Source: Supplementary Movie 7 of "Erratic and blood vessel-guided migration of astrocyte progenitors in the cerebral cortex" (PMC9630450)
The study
The authors label cells born in the ventricular zone of the embryonic mouse cortex by in utero electroporation, then film them in brain slices and in living embryos to learn how astrocyte progenitors behave as the cortex forms.

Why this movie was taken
It is one of the slice recordings that show labelled cells together with blood vessels. The embryo is Flt1-DsRed, so vascular endothelial cells express DsRed (shown in magenta). Green is EGFP plus membrane-bound LynEGFP, switched on by Nestin-Cre, which labels astrocyte progenitors preferentially. No gene is disrupted. Electroporation was probably at E15 with filming from the next day, as stated for the companion movie. Slices were 250 µm coronal sections filmed by confocal microscopy; about 10 focal planes (about 50 µm) were generally merged per frame. Single merged panel, 49 frames; the printed clock runs from 00:00 to 24:00 (read as h:min), about 30 min per frame. Scale and orientation are not given.

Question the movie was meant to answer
How do the green cells and the blood vessels behave relative to each other over one day?

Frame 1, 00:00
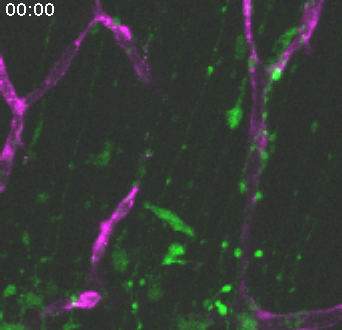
Two systems meet in this slice: a growing capillary network, whose endothelial cells express DsRed from Flt1, and cells derived from ventricular-zone progenitors, carrying EGFP and membrane LynEGFP. In the embryonic cortex, radial glia span the wall and produce neurons first, then increasingly glia. Newborn neurons mostly travel outward along radial fibres, whereas astrocyte progenitors must spread throughout the tissue and eventually contact vessels. Nestin-Cre favours these progenitors but does not prove the identity of any one cell, so shape and behaviour will matter. The movie tests whether the vessels act as tracks, stopping points or merely neighbours.

At the start, the endothelium already forms branched tubes, with paired bright walls around a dimmer core in several segments. Some apparent vessel ends may simply leave the merged planes. Faint, roughly parallel labelled fibres are probably radial glial processes and give the radial axis. One spindle-shaped cell lies obliquely across that axis near a vessel segment, so it is not simply aligned with the fibres; another extends a process alongside the long vessel. Labelled patches also line that vessel, perhaps progenitor processes or radial glial contacts, although overlap in 50 µm of merged depth cannot prove touch. Direction of travel is not yet known.

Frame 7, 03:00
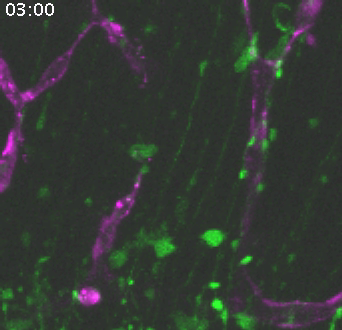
The labelled cells are exploring by remodelling their processes, and they do not share one direction, unlike neurons climbing steadily along radial fibres. The spindle-shaped cell crossed the fibres away from the short vessel, shortening as it went, and is now rounded short of the long vessel. This may be a pause or preparation for division; no division is visible. Its neighbour barely moved its body but extended branches toward the short vessel, while a fainter cell travelled sideways to that vessel's tip.

The cell beside the long vessel first sent a process away from the fork, then extended back and moved its body to the branch point. The endothelium could be guiding it, but vessel and fibres run nearly parallel here, so radial guidance remains possible.

Cell movement, not vessel growth, explains these new associations, but the endothelium is not static. The long vessel began as one continuous line joined to a transverse vessel below; by 02:00 that link has dimmed almost to background, through retraction or tilting out of the merged planes. The DsRed structure below the short vessel, already rounded at the start, lost its trailing tail, perhaps through retraction or slice stress.

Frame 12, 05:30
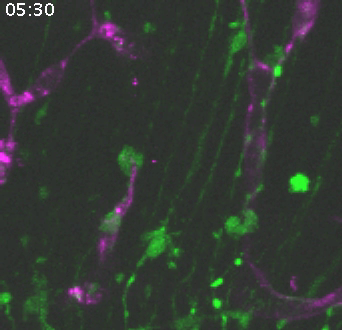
Labelled cells now engage the endothelium in several ways: arriving, moving along it, staying and leaving. The rounded cell completed its crossing to the long vessel within about an hour, put out short processes there, then became two-lobed with one lobe overlying the endothelium. This could be division or spreading around the tube; the lobes still look joined. A dimmer cell beside the short vessel's lower end moved onto it and partway along, suggesting it uses the endothelium as a substrate. The cell at that vessel's tip stayed there even as the tip shifted.

Contact is reversible, however: the fork cell continued along the thin branch, then swung off it, with a process parallel to the radial fibres. The branched neighbour kept its place while extending a long process roughly along that axis. A newly bright cell rounded up away from any vessel.

The endothelium is losing connections. The faint threads joining the short vessel to the rounded DsRed structure vanished by 04:30 as that structure fragmented, probably through slice stress or regression. The strand below the upper junction thinned to about a third of its starting width, and one upper segment shortened, leaving a remnant.

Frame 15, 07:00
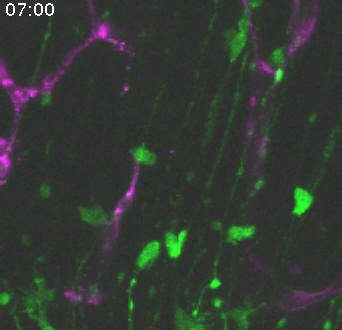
Contact with vessels continues to look dynamic: some labelled cells stay, others leave or arrive. The cell partway along the short vessel moved its body off sideways, leaving a tapered end near the endothelium, while the tip cell shifted around the tip yet stayed with it. A dim cell below the upper network moved up to a vessel near its junction.

The two-lobed cell drew together into one compact body across the faint end of the long vessel, so its lobes now look like a shape change rather than division. That end is now free: the DsRed link to the transverse vessel below is no longer detectable. The bright rounded cell also did not divide; it became angular and moved a short way, probably repolarizing.

Beside the branched neighbour, small processes consolidated into a second bright body, now clearly separate. This could be a daughter, but no clear mitotic rounding was caught, and a second cell emerging from overlap remains possible.

The upper capillary narrowed from a tube to a cord and its side branch became beaded fragments, while the short vessel lost about a quarter of its early width. Lack of blood flow in the slice may favour this; constriction and regression cannot yet be told apart.

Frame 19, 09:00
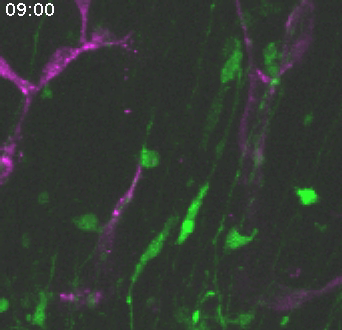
The labelled cells are switching between compact, exploratory shapes and polarised ones. The branched neighbour and its adjacent companion both became spindles parallel to the radial fibres: the companion lost one arm of its V and lengthened the other, but its body advanced only modestly. Reorganising cytoskeleton probably set this polarity; no vessel lies along their path. A neuron becoming bipolar could look the same, so identity stays open.

The cell at the faint end of the long vessel rounded for about an hour, then regrew a hooked process without dividing. The bright angular cell sent a process to one side, then the other, without net travel. The cell beside the thin branch drifted back toward fork level.

At the short vessel, the tip cell stayed, while the cell that had left rounded up and then reached back, so contact can be renewed.

Vessels change in opposite ways. The upper capillary segment is broad again, so its narrowing was reversible, although its side branch remains a stump with fading fragments. The short vessel is now a cord little over half its starting width, and the long vessel's visible stretch below the fork has shortened to less than half.

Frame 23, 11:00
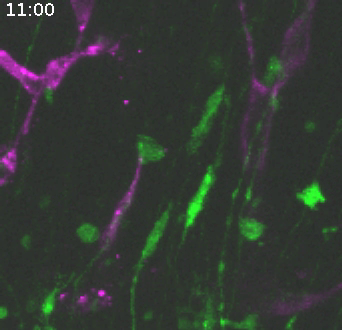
Labelled cells now travel both ways along the radial axis, unlike a uniform outward stream of neurons. The former fork cell held its body near the thin branch while a faint process lay ahead of it. After 10:30 the body shifted abruptly into that path, away from the endothelium, probably by pulling its nucleus into a leading process. The companion spindle first thickened at its rear, then thinned and advanced modestly the opposite way; neither needed a vessel alongside.

At the short vessel, the tip cell threw its body out sideways, then drew back into a wedge without releasing the endothelium, suggesting firm adhesion. Its neighbour lost the process reaching the vessel and rounded up, so that renewed contact was brief. The cell at the long vessel's faint end rounded again, and the bright angular cell rounded, then sprouted several short processes; neither divided.

Beside the upper junction, the broad capillary limb narrowed to a neck by 10:30, then closed against the junction again by 11:00, another reversible change. The strand below the junction stayed thin. The granular DsRed remnant is now separate puncta, consistent with continuing endothelial regression there.

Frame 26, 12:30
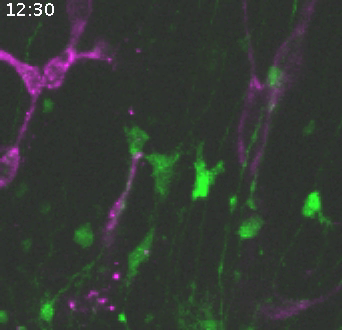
Labelled cells are switching from straight spindles to branched, searching shapes, and one of them crosses from one vessel's territory to another's. The former fork cell slid along the radial axis and then veered toward the short vessel, covering most of the distance by 12:00. By 12:30 it had broadened and sent out two arms, one reaching the tip region already occupied by the tip cell. Contact is plausible but unproven in merged depth; the arm could be sampling the endothelium or that cell.

The brightest spindle split its leading end into two branches, then lost its tail and shortened, probably actin-driven probing followed by rear contraction. The lower spindle moved the opposite way as its long process disappeared. The tip cell stretched outward and recoiled, still attached. The rounded cell at the long vessel's end merely became oval.

Beside the upper junction the capillary limb has opened into a loop, set off from its neighbour by a narrow cleft. The strand below the junction remains thin.

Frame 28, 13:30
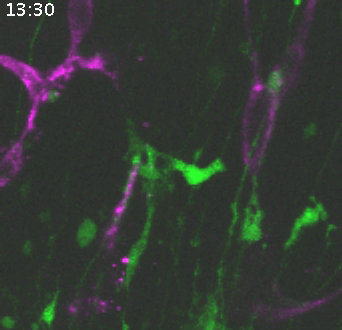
Several labelled cells now converge on the short vessel's tip by extending processes, not just by moving their bodies. The former fork cell bent around the tip, then by 13:30 became a lacy set of branches there while the tip cell thinned, so their boundaries are hard to separate. A long radial process now joins the lower spindle to this site; it may be the spindle's own, or partly the former fork cell's trailing tail, which reached down there at 13:00. The bright branched cell re-formed as a V, one arm toward the cluster and the other toward the long vessel. Endothelial cues or contact between progenitors could both explain this; gap junctions or adhesion cannot be judged here.

Across the gap from this cluster, the upper network's DsRed stump has begun to send a fine filament down toward it, resembling a sprouting tip cell's filopodium.

The rounded cell at the long vessel's faint end grew a meshed, tapering process toward the endothelium without dividing, so its rounding was again a pause. Farther down, a cell lost the long process aimed at the short vessel, showing that probing is not always followed by contact.

Near the upper junction, the open endothelial loop narrowed to an irregular cord while the thin strand below began to thicken.

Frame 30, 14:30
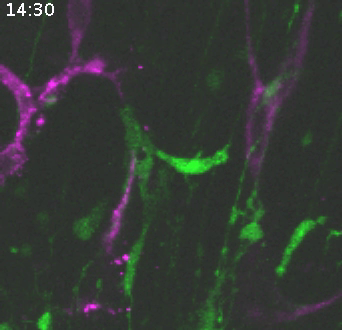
The progenitors at the short vessel's tip now extend into the gap between two pieces of endothelium. The dim, lacy labelled mass has consolidated into a broad process pointing beyond the tip. From the upper network, the DsRed stump's fine extension has forked, and one prong curves down almost to meet the labelled process. This resembles a sprouting tip cell's filopodia, so a stump that had shortened for hours can still grow. Mutual attraction or a shared path is possible; contact is not resolved.

The bright V-shaped cell flattened into a crescent, keeping one arm at the cluster and pushing the other closer to the long vessel, probably under tension between two anchored ends. The angular cell drew in its branches and elongated into a rod. Beside the short vessel, the rounded cell sent a broad, faint process back toward it, renewing its probing.

Near the upper junction, the strand below broadened to about its starting width, but the neighbouring limb stayed beaded, its link to the junction thinned and a DsRed fragment separated, so remodelling is local.

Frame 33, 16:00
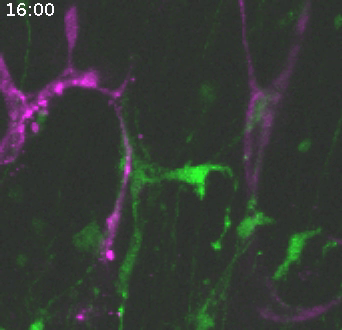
The endothelium has apparently bridged the gap between the upper network and the short vessel. The sprout from the DsRed stump grew down as the vessel's tip extended up; a thin line nearly joined them at 15:00, became continuous by 15:30 and brightened by 16:00. This looks like anastomosis, in which tip cells meet, adhere and later form a lumen. The strand is still a thin cord, so neither fusion nor a lumen is shown, and merged depth could hide a small gap. Tissue movement helped too: before the sprout crossed, the distance between the upper arch and the vessel's tip had already shrunk by about 40% from the start, as the arch crept toward the vessel and the tip shifted to meet it.

The labelled progenitor processes occupied this route before the DsRed strand became continuous, then thinned and split along both its sides. They may have guided or supported the sprout, or simply followed the same cues.

The bright crescent cell kept a fine, meshed link to this site, but bent its other arm down short of the long vessel and put out a new process. The cell at the long vessel's faint end gathered its meshwork into short arms. Beside the short vessel, the faint cell broadened and now borders its lower end.

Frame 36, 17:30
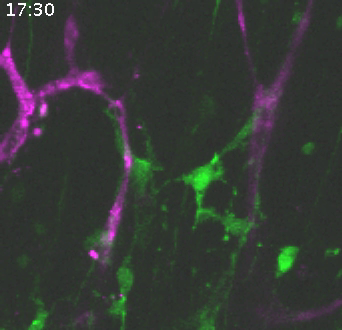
The new endothelial bridge is stabilising: its DsRed strand stays continuous for another 90 minutes and brightens and broadens near the upper network, while the forked filopodium-like extension there fades to a trace. Loss of exploratory filopodia would fit a completed fusion, so this supports anastomosis. A small opening in the bridge's upper end could be an early lumen or two cords side by side; in other developing brain capillaries, newly joined segments have narrow, irregular lumina at first (PMC6557217). A labelled process still lines the bridge, and the lacy mass beside it has condensed into a compact body, so at least one progenitor stays after the connection forms.

The bright crescent cell became multipolar, thinning its link to the bridge and dismantling its long curved arm into fragments. Its lower branch, meanwhile, lengthened toward the cell at the long vessel. A thickening process from the long vessel's fork now meets its upper arm, probably from the dim cell there. These meetings suggest progenitor-to-progenitor contact sampling, though merged depth leaves touch unproven.

The lower spindle withdrew its long process and shortened, and the faint cell by the short vessel moved over the endothelium. The rod-shaped cell rounded without dividing.

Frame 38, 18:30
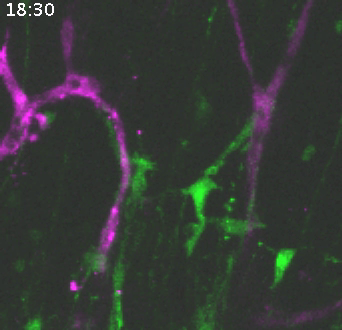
The endothelial bridge is consolidating, as expected after sprouts join: its thin upper link thickened by 18:00 and is now a smooth DsRed cord running from the upper network into the short vessel. The small opening I suggested might be an early lumen closed within 30 minutes, so it was probably a gap between two cords. A new round DsRed-free hole at the nearby branch point could be a lumen or vacuole, but needs to persist. A progenitor process still lines the bridge's inner side, while the compact cell opposite lengthened alongside it.

The bright cell is trading branches. It kept the arm to the long vessel's fork, let its link toward the bridge fade, and swung the tip of its lower branch away from the long-vessel cell into a thickening process, its body shifting after it. That neighbour flattened across the endothelium and by 18:30 reached back to the base of the same branch, so they still meet in projection. The long vessel's DsRed now extends down to this cell again, partly reversing its earlier retreat. Between 18:00 and 18:30 the lower spindle regrew its radial process, and the faint cell slid to the short vessel's lower end.

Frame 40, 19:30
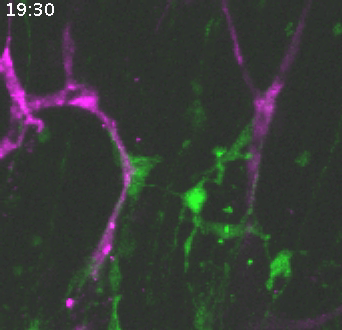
The progenitors now form a loose web of fine processes spanning both vessels, while the new endothelial bridge holds. The compact cell beside the bridge sent out a side process by 19:00, withdrew most of it, and spread into a wedge flush with the DsRed cord, which suggests adhesion. The bright cell's link to this cell had not been lost for good: a thread ran between them again at 19:00. By 19:30 the bright cell had rounded its body while its arm to the long vessel branched, one twig reaching the endothelium. The flattened long-vessel cell and the former rod cell also reached toward each other. Contact sampling could help set spacing, but touch is unproven.

The DsRed-free hole at the branch point shrank and distorted as a bright endothelial mass gathered beside it, weakening my lumen reading. Near the upper junction, a broad limb thinned abruptly after 19:00 while a rounded DsRed protrusion became a hook, perhaps a new sprout or a retracting remnant.

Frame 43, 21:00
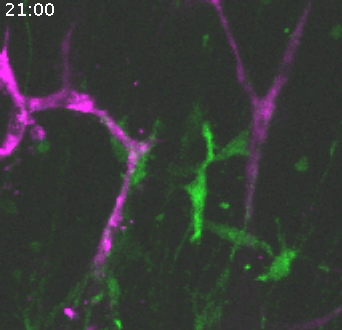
The new bridge is itself starting to branch, at the spot where the wedge-shaped progenitor adheres. By 20:00 a short DsRed spur pushed out of the cord into the wedge, and by 21:00 it was a triangular projection with a fine tip aimed toward the long vessel, while the cord bent outward at its base. This resembles a new endothelial sprout. The progenitor parted around it, one thin process above and its body below, as happened along the first bridge. Progenitor-derived cues such as VEGF, or pulling through adhesion, could favour sprouting here; the movie shows only the association.

The bright cell lost its thread to this site and its lower fine branch, then became a spindle along the radial axis. The broad process at the long vessel's fork persists. The former rod cell became multipolar and now nearly meets the long-vessel cell.

The hook rounded into a ring-like body apparently separate from the vessel, so it was probably a remnant, not a sprout. The thinned limb broadened again, and the branch-point hole closed, so it was not a stable lumen.

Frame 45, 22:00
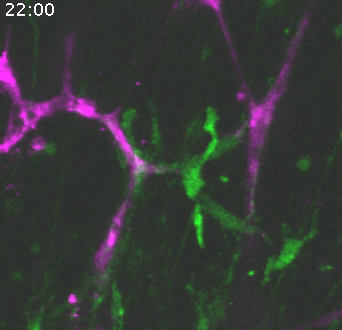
The endothelium now appears to be building a second connection, and sprouts from both sides follow progenitor processes. At the bridge, the broad spur collapsed by 21:30 and a fine DsRed filament replaced it, lying along a thin process from the bright cell. By 22:00 this filament had thickened at its base and reached most of the way to that cell. From the long vessel, a thin DsRed extension appeared along the broad process near the fork, pointing back at the same cell. As in the first bridge, labelled processes occupied the path before the endothelium did, so guidance looks more plausible, though shared cues remain possible. The two sprouts have not met.

Not every sprout finds such a partner: a short filament also rose from the upper part of the bridge at 21:30 and had shrunk to a small spike by 22:00.

The bright cell pulled its body toward this crossing while its tail pinched to a faint neck. Dim signal still links the two parts, though some may come from the overlapping long-vessel cell, so the tail is thinning rather than clearly shed; no mitotic rounding preceded it. The former rod cell became a spindle, withdrawing from its neighbour, while the long-vessel cell stretched toward the bright cell.

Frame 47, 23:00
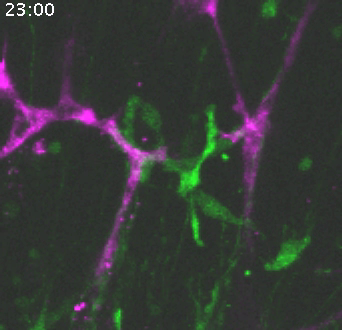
The second connection is still forming, but unevenly: the long-vessel sprout advances while the bridge sprout consolidates. The long-vessel sprout thickened by 22:30, and by 23:00 its irregular, probing tip lay beside the bright cell's upper arm. The bridge sprout lost its fine tip and became a short, blunt stub, probably filopodial retraction while the base thickened. The DsRed gap remains, but labelled processes still span it, so progenitors again occupy the route before the endothelium is continuous. That fits guidance without excluding shared cues. The two vessels are also being carried together: the fork lies about a fifth nearer the bridge's bend than at 20:00, so sprouting alone does not close the gap.

The bright cell keeps its body in this gap, with dim processes meeting it from both sides. Its tail was broadly joined at 22:30, then narrowed to a faint neck again. Beside the bridge, two progenitor processes now arch together over the stub. The former rod cell drew in its fine ends and became compact.

The short vessel's broad lower end narrowed and became granular, so remodelling continues there too.

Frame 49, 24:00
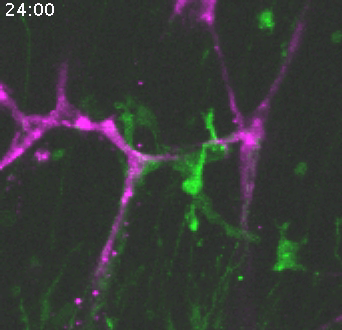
The second connection has apparently bridged its gap. By 23:30 the long-vessel sprout had reached the bright cell's upper arm; in the next half hour it crossed that arm, while the bridge stub re-extended a thin filament. Their DsRed signals now meet in a faint strand, consistent with anastomosis, although it is continuous only in this last frame, fusion and a lumen are not shown and merged depth could hide a gap. The stub's blunting was therefore a pause. Continued drift of the long vessel's fork toward the bridge also shortened the distance.

The bright cell's arm became kinked where the endothelium crosses it, perhaps through adhesion or tension, as its body rounded below and its tail shrank to a small knob. The long-vessel cell thinned to a slender process but still reaches the vessel's lower end. The former rod cell rounded, then sprouted short processes without dividing.

Over the day, progenitors repeatedly touched and left vessels, and twice spanned a gap before endothelium bridged it. This suggests mutual guidance, but shared cues remain possible; testing causation would require removing the cells or their signals.

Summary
Astrocyte-lineage progenitors search the cortex by repeatedly remodelling their processes, while endothelial cells extend, withdraw and reconnect capillaries around them. From 00:00 to 13:00, labelled cells moved in both directions along the radial axis and across it. They reached vessels, followed or stayed on them, and often left. Many alternated between rounded, spindle and branched shapes, with no clear division seen. Meanwhile the endothelium lost connections: the long vessel parted from a transverse vessel (faint from 02:00, undetectable by 06:00–07:00), and the short vessel was cut off below and thinned to a cord. From about 13:30, progenitor processes gathered at the short vessel's tip and filled the gap above it, just as a fine endothelial sprout started down from the upper network. DsRed was continuous by 15:30, and the link had become a smooth cord by 18:30. A progenitor then lay flush with this bridge (19:30), and a spur emerged there at 20:00–21:00. Sprouts from the bridge (21:30) and the long vessel (22:00) advanced along progenitor processes and apparently met at 24:00, in the last frame only. The vessels also drifted toward each other, shortening both gaps. Both links look like anastomosis, but neither fusion, a lumen nor blood flow was shown.

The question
Partly answered. Progenitors contact vessels repeatedly but reversibly: some use endothelium as a substrate or anchor (09:00, the tip cell), while others travel without a vessel alongside (09:00, the spindles). The relation may run both ways, because progenitor processes occupied two gaps before endothelium crossed them (13:30 to 15:30; 19:30 to 24:00), and progenitors stayed beside the new links. The companion Supplementary Movie 6 shows the same order in another recording: a labelled cell spans most of the way from a blunt vessel to its neighbour by about 04:00, and a DsRed filament follows beside it at 05:00–05:30. These movies show order, not cause. Endothelium also changes without an obvious labelled partner, as when the strand below the upper junction re-thickened around 14:00. Merged depth leaves touch unproven, Nestin-Cre does not fix each cell's identity, unlabelled cells are invisible, and three chosen examples could still reflect shared cues.

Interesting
First, the second sprout arose where a progenitor adhered to the endothelium. In other work, loss of radial glia makes late-embryonic cortical vessels regress without a clear change in VEGF levels (PMC3551952), and loss of astroglia slows early postnatal vessel growth and branching (PMC3480497). Progenitors here might supply a scaffold, Wnt-related stabilisation or VEGF. Confidence is moderate for the association, low for cause; ablate single progenitors or remove these signals, then count sprouts against unlabelled sites.

Second, the first bridge may be a reconnection. At 00:00 the upper branch pointed toward the short vessel with DsRed puncta between them; it had shrunk to a stump by 09:00, then regrew. Elsewhere, regrowth along empty basement-membrane sleeves was reported in tumours after short treatment, whereas corneas after long regression mostly did not reuse them (PMC6863948). Reuse would weaken the case for progenitor guidance here. Confidence is low to moderate; label collagen IV and film single planes, with flow-bearing embryos as a comparison.

Third, progenitors often rounded up and then sprouted again, apparently without dividing. Rounding may reset polarity between searches. I am fairly sure of the behaviour, less of its purpose; image a nuclear or cell-cycle reporter with F-actin, and inhibit myosin to see whether direction changes become rarer.

